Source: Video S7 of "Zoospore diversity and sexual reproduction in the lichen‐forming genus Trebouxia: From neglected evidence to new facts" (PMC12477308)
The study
The authors grow four Trebouxia species, normally the algal partners in lichens, as axenic cultures without a fungus. They follow the motile flagellate cells live by light microscopy, examine fixed cells by scanning electron microscopy, and search genomes for selected genes, to understand the role of flagellate cells in the life cycle.

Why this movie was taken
Earlier work mostly used fixed cells, so behaviour could not be followed over time. Here T. angustilobata (strain SAG 2204), grown for about 3 weeks on solid medium, was suspended in liquid Bold's Basal Medium and placed on a thin agar layer of the same medium on a slide, with no coverslip. This keeps swimming cells in a small area of liquid near the cell groups. Single-panel colour light microscopy, with no stain or fluorescent marker described for the live cells. There is no printed clock, and frame interval and playback speed are not stated. The scale bar reads only "200pixel"; its physical length is not given.

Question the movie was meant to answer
How do living flagellate cells of this species behave over time, and what becomes of them?

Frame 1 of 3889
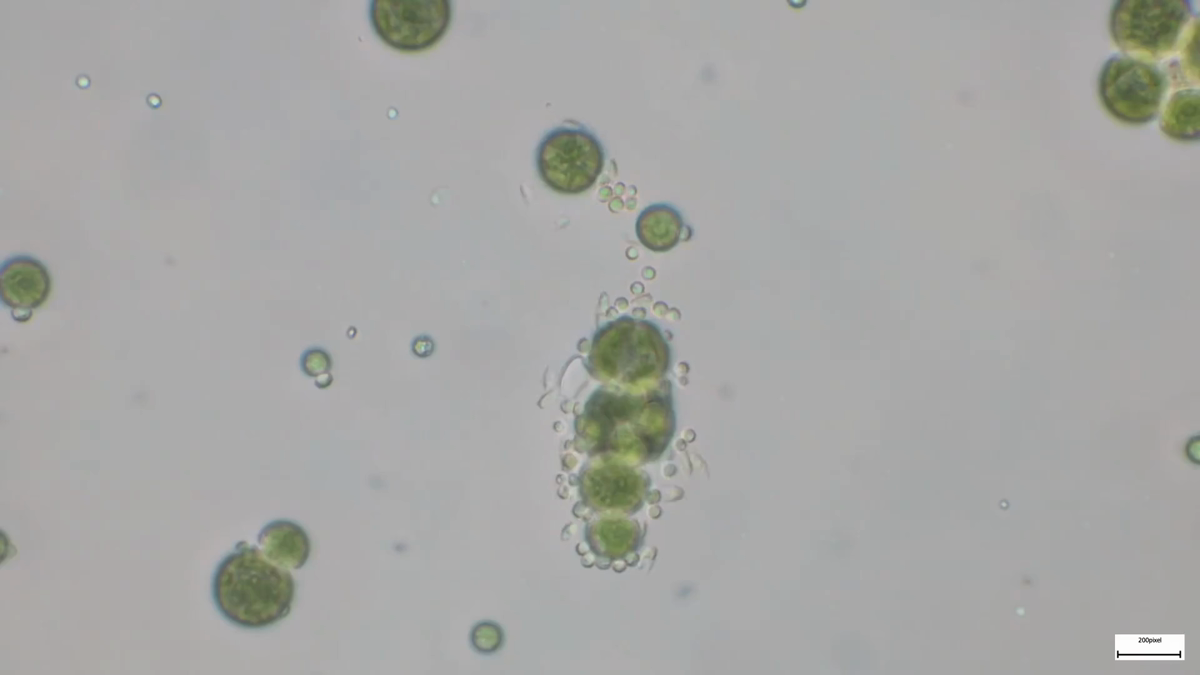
Trebouxia angustilobata lives mostly as round, walled, non-motile cells, each largely filled by one lobed chloroplast, whose chlorophyll gives the contrast in this unstained view. In Trebouxia generally, a mature cell divides its contents inside the mother wall and releases either walled, non-motile spores or small biflagellate cells. The flagellates may act as zoospores, which settle, round up and build a wall, or as gametes, which fuse in pairs; both roles have been proposed (PMC12835649). Which of these happens here, and how long the swimmers last, is what following live cells can test.

At the start, the culture holds several stages at once. Large vegetative cells show a granular, folded chloroplast, and one member of the central stack is partitioned into several pigmented masses, probably daughter cells formed by internal division. Dozens of tiny cells crowd the edges of this stack and form a small cluster beside a nearby single cell. Most look round, while slender, pale bodies among them could be elongated swimmers or wall remnants. Against the lowest stack cell, one body has a broad pigmented end and two pale prongs, so it could be two flagellates lying or joined side by side; a shorter oval body with a pale tip lies on that cell's other side. Flagella are not resolved, and one frame shows neither swimming, mating nor settlement.

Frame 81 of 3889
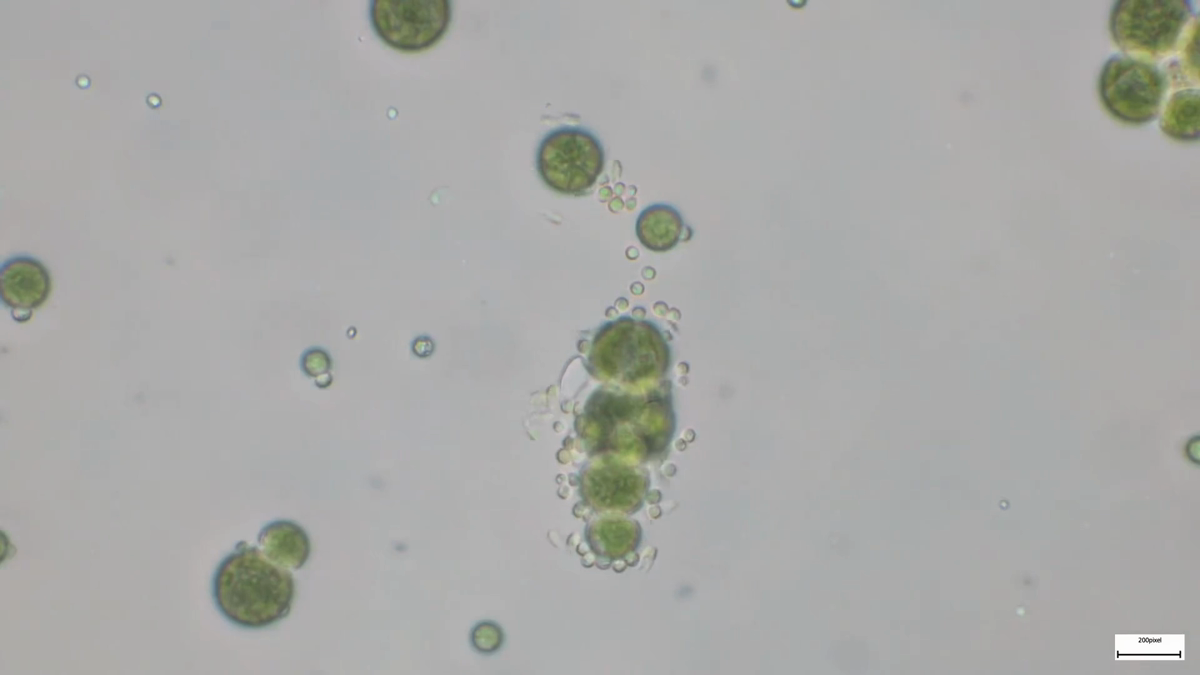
The population now separates into swimming and resting cells. The slender, pale bodies are the active flagellates: around the central stack and both single cells, they change place and orientation from one moment to the next, while the small round cells keep their positions. Their different directions beside motionless neighbours argue against drift and fit flagellar propulsion, although flagella are still unresolved. So most of the tiny round cells are not swimming, and most slender bodies are not wall remnants. The clear, curved outline beside the uppermost stack cell does stay put, so it may be an empty mother wall.

Two bodies at the lowest stack cell behave differently from both groups. The two-pronged one stays in place and keeps its shape, and the oval one on the other side only shifts and turns a little. Both may be flagellates that have slowed or paired. The swimmers keep to the margins of the large cells, probably because the thin liquid film there confines them; attraction to the cells cannot be excluded. The round cells may be flagellates that settled earlier, or small autospores. No release is visible, and the large cells do not change.

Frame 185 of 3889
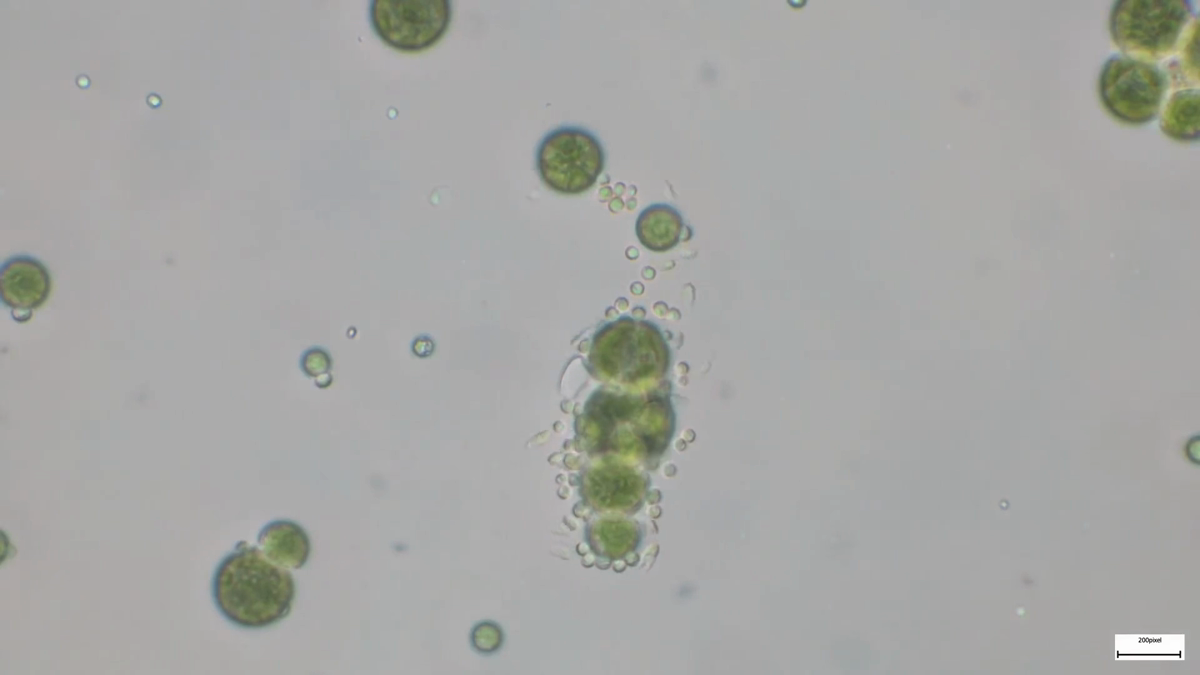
The flagellates keep swimming over the same ground as before: along both flanks of the stack, through the gap above it and around the two single cells. What changes is where they happen to be, with less activity at the larger single cell and more around the smaller one and the gap. Several look bent or crescent-shaped, which fits flexible cells without a rigid wall, though tilt could add to it.

The swimmers stay close to this group, and none is evident around the isolated large cells elsewhere. That supports a local origin, probably release from mother cells here, with a shared liquid film holding them in; attraction to the cells remains possible. The tiny round cells hold their places, the putative empty wall persists, and the partitioned cell releases nothing visible.

At the lowest stack cell, the two-pronged body has not moved or changed. The oval body on the opposite side turns, presses against the cell and begins to move along it, while free swimmers pass close by. It is shorter and broader than they are and hardly travels, as expected of a flagellate slowing down, although nothing yet shows that it will settle.

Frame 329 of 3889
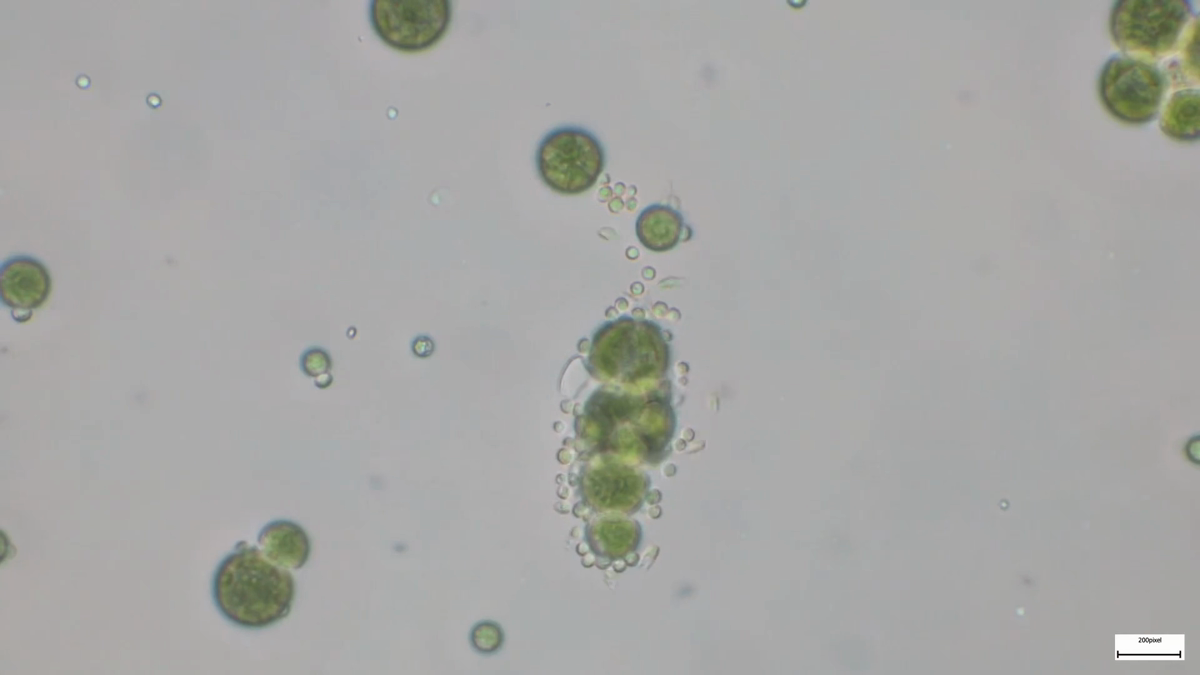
The flagellates are still swimming within the same limits. They visit every side of both single cells and both flanks of the stack, but they go no farther than about half a large-cell width beyond the stack and do not reach the distant cells. A zone that traces the whole group at a nearly even distance fits a connected liquid film, whose edge probably turns swimmers back, better than attachment to one mother cell.

The short oval flagellate beside the lowest stack cell moves up early in the interval and stops among the small resting cells of the third stack cell. There it turns in place and shortens, losing much of its pointed shape, which makes it the best candidate so far for a cell that is settling. The two-pronged body on the opposite side of the lowest cell stays put, its two pale tips still separate.

Several slender bodies briefly lie side by side beside the top stack cell, then separate or move on; blended video frames could also multiply one swimmer, so this is not evidence of mating. The round cells hold their places, and no release is visible.

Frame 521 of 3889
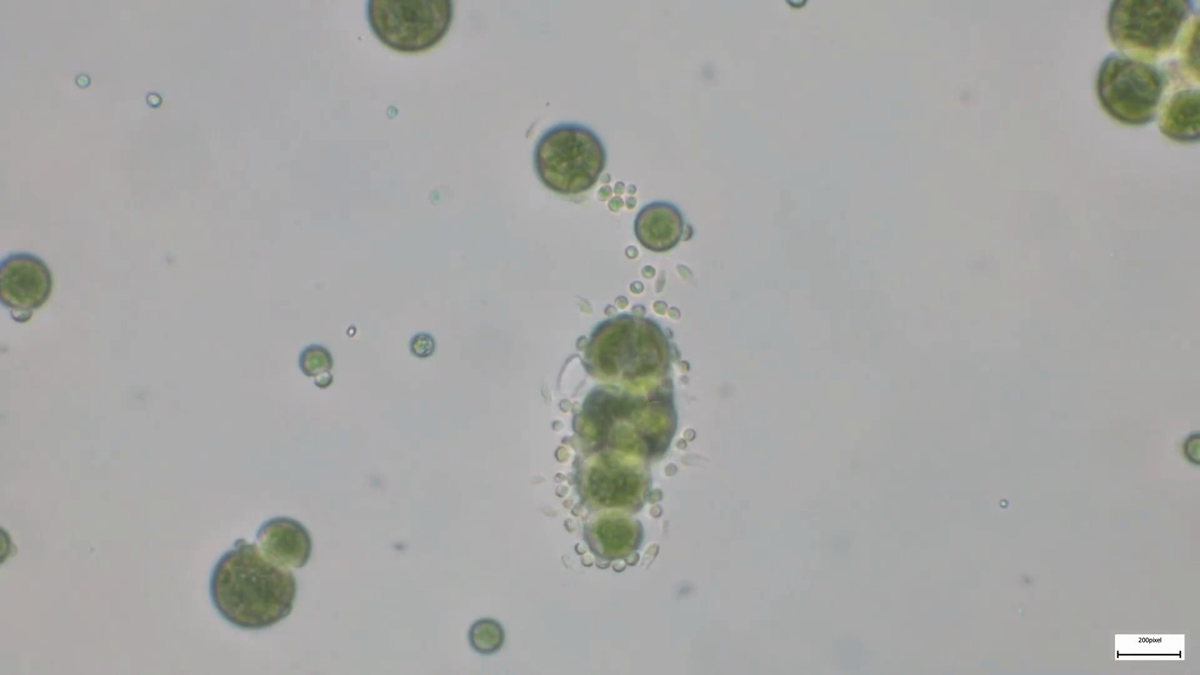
The flagellates are still swimming, and their number is about what it was before, so the fewer bodies noted last time were a fluctuation. They come and go in the gap below the two single cells and along both flanks of the stack, and one ends up on the far side of the larger single cell. None reaches the distant cells, so the limit on their range holds, as a confining liquid film would predict. The focus changes from mid-interval and does not return, so apparent darkness and width of cells cannot be compared across it.

The two-pronged body against the lowest stack cell is one persistent individual, not a succession of visitors: it is there throughout, with its pigmented end and its two pale tips. It may be two flagellates joined side by side, or one cell whose pale end looks forked.

The oval flagellate shows that stopping can be reversed. It leaves the resting cells of the third stack cell, moves back along the flank and spends the rest of the interval pressed against the lowest cell. The small round cells keep their arrangement, including the cluster between the single cells, and the partitioned cell stays closed.

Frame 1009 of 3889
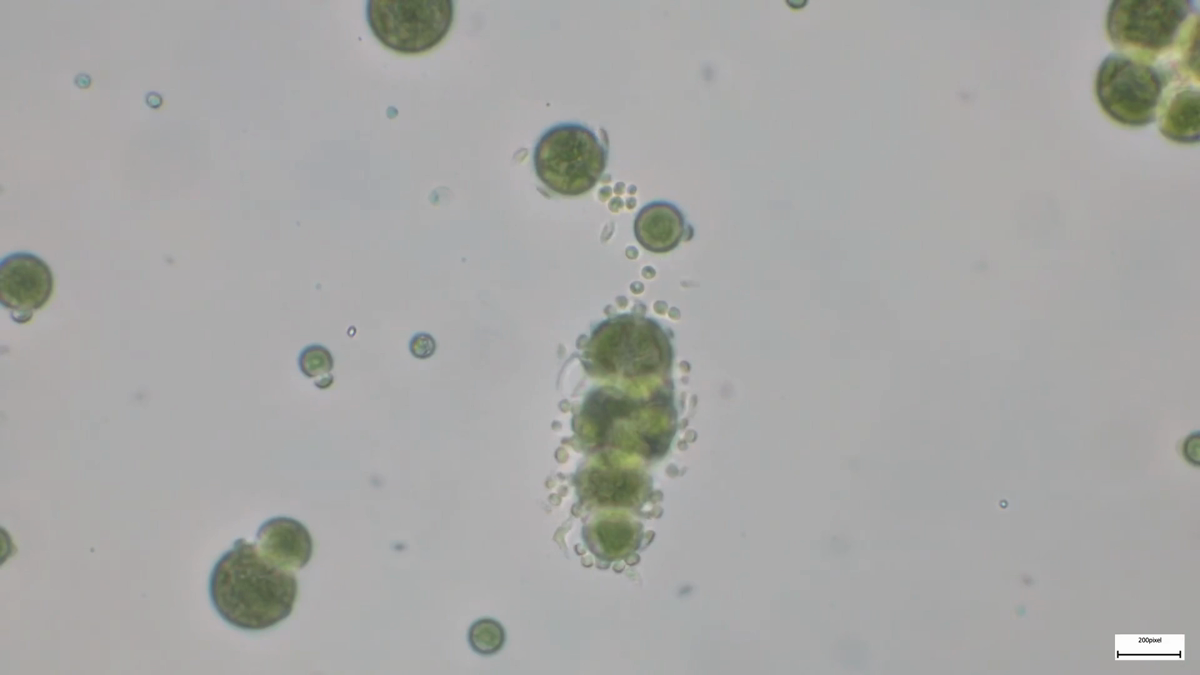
One flagellate settles in this interval while the others swim on. The oval one that had been wandering beside the lowest stack cell moves up among the small resting cells of the third cell, stops early in the interval, and then stays, becoming rounder until it resembles its neighbours. The row there has gained a member. Wall formation cannot be seen, so it is settled by position and shape only.

On the flank beside the lowest cell, a body nearly twice as long as an ordinary swimmer appears from mid-interval. It bends into a V with two pale, tapered ends and the pigment gathered around the bend, and it stays in one piece to the end. Two gametes joined at their chloroplast-bearing rear ends would look like this, and companion recordings of this species are described as showing fusion that starts at the posterior ends; one unusually long, bent cell is the alternative.

Late on, the two-pronged body on the opposite side swings round and shifts about its own length along the lowest cell. It is still motile, therefore, not gone. The remaining flagellates shift much of their activity to the larger single cell, again without reaching the distant cells, and the partitioned cell stays closed.

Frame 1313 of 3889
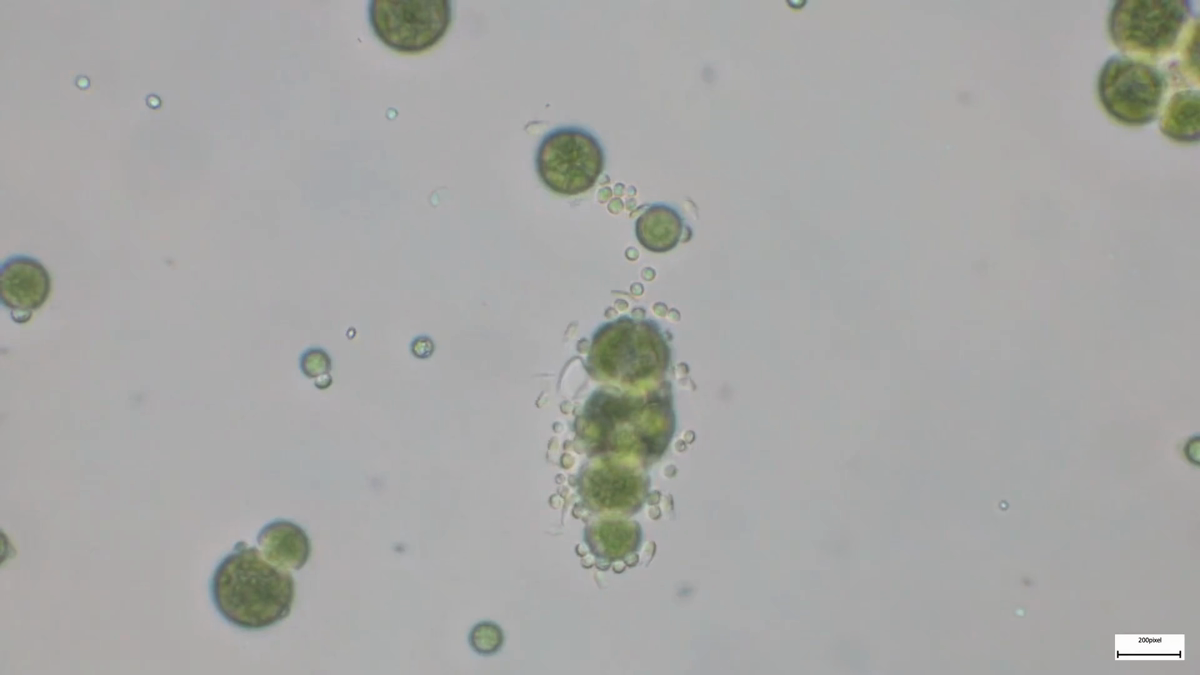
The V-shaped double body and the two-pronged body both move, and both remain in one piece. The V lies beside the lowest stack cell at first, then draws back into the cleft between the two lowest cells, where only parts of it show before a curved length emerges again late on. Mid-interval the two-pronged body returns along the lowest cell to its earlier place, and as it turns its two pale tips stand clearly apart on one pigmented end. That shape fits two flagellates joined at their rear ends with the front ends side by side, more than a single settling cell, though the join itself cannot be resolved.

The other flagellates are still swimming: they visit the larger single cell as often as before and pass around the smaller one and through the gap above the stack, close to the group and never to the distant cells. The six-cell cluster and the short chain of round cells keep their number and arrangement. The cell that settled beside the third stack cell stays where it is while swimmers brush past, which supports lasting settlement. A late focus change makes slender bodies look thinner, so their width then says little. The partitioned cell stays closed.

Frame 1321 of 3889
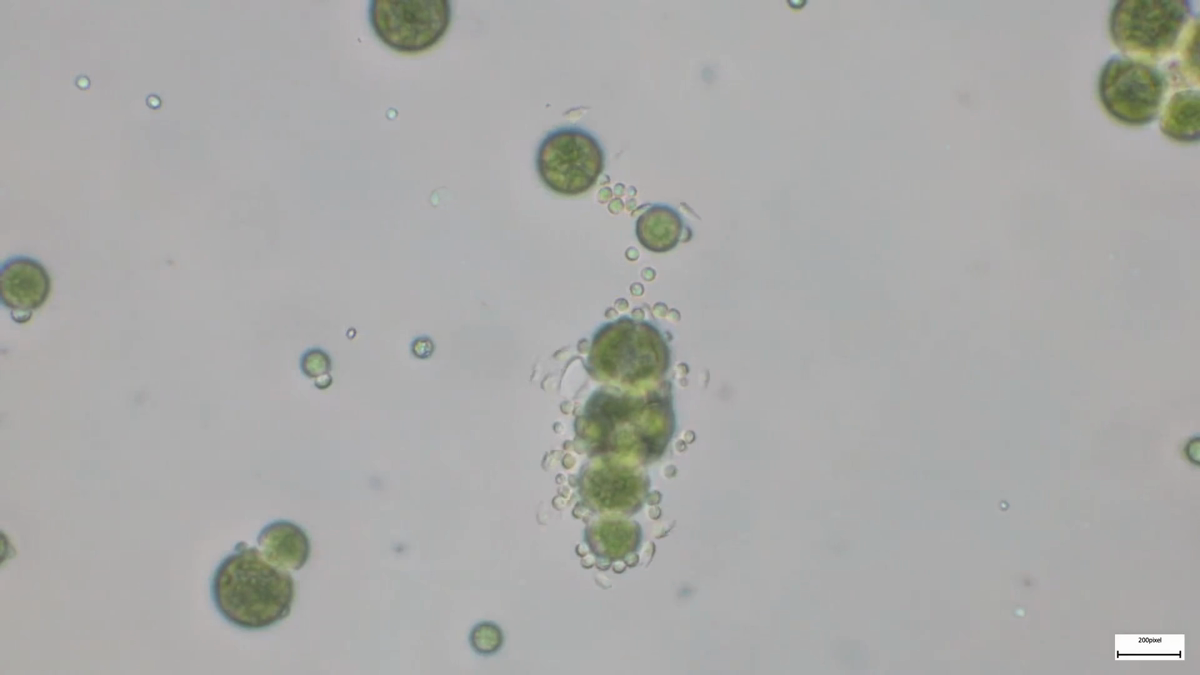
The flagellates are swimming along the edges of the large cells, and this interval is short enough to suggest individual paths. One slender body beside the larger single cell appears to travel around that cell's outer margin, turning as it goes, covering roughly half to two-thirds of a cell diameter. Its curved path fits a swimmer guided by the cell surface or by the rim of the liquid film, though its identity between frames is inferred. Others leave the gap above the stack, change position around the putative empty wall, or move down the opposite flank toward the lowest stack cell.

Not all slender bodies move equally: one beside the smaller single cell pivots almost in place, and another against the lowest stack cell barely shifts. They may be pausing, held in shallow liquid or beginning to settle; neither rounds up, so settlement remains unproven. The round cells and the partitioned cell do not visibly change, and bodies near the empty wall show no clear fusion.

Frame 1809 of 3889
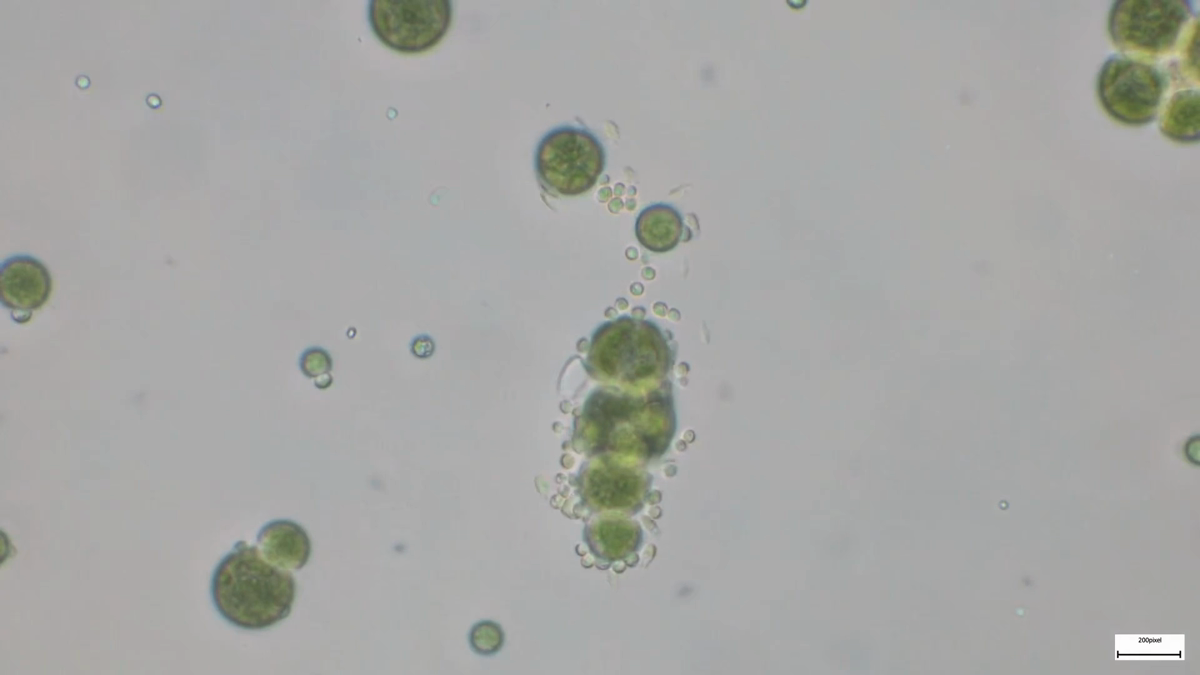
Two long-lasting bodies stay at the lowest stack cells while the rest of the flagellates swim on. In the cleft between the two lowest cells, a long body wraps around a small resting cell from early in the interval to the end, flexing and sliding but remaining one piece, with a pale tapered tip and a pigmented part. It is probably the V-shaped double body seen there before, although it could not be followed without a break. On the other side of the lowest cell, the two-pronged body keeps its place; its two tips are still visible but shorter and closer together, as if the two halves were merging or one cell were drawing in its pale end.

Elsewhere slender bodies cross the gap above the stack early on, then appear between the two single cells and above the larger one. The flank beside the putative empty wall, busy at the start, is almost clear by the end; that outline has kept its shape, which supports a shed mother wall. The swimmer that pivoted beside the smaller single cell was probably only pausing, because that spot looks vacant mid-interval before a slender body appears there again. The six-cell cluster and the chain keep their arrangement, and the partitioned cell stays closed.

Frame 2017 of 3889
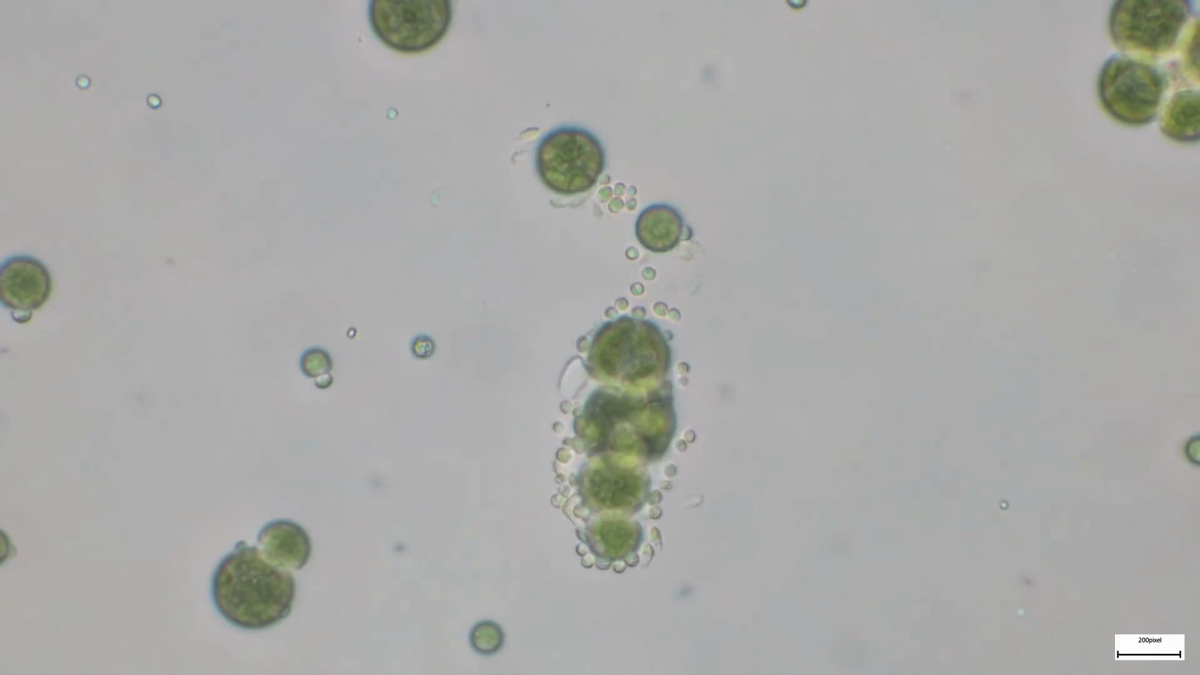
The two-pronged body at the lowest stack cell is losing its prongs. It is the same individual throughout the interval, not a series of visitors to a sheltered spot, and its two pale tips shorten and draw together until the pale end looks almost like one blunt tip. A pair of flagellates completing fusion from the rear forward would change in this way; a single flagellate withdrawing its pale front end before settling is the main alternative.

In the cleft between the two lowest cells, the long body still curves around a small resting cell, pigmented in the middle and pale at its free tip. It flexes but does not leave, so it behaves unlike the free swimmers, which pass within moments.

Those swimmers cross the gap above the stack, pass the putative empty wall and leave it again, and by the end several lie on the outer side of and below the larger single cell. One stands off the lower stack flank, roughly half a large-cell width away. Swimmers therefore need not touch a cell surface, which favours confinement by a liquid film over adhesion, though attraction could still draw them back. The six-cell cluster and the chain gain no members, and the partitioned cell stays closed.

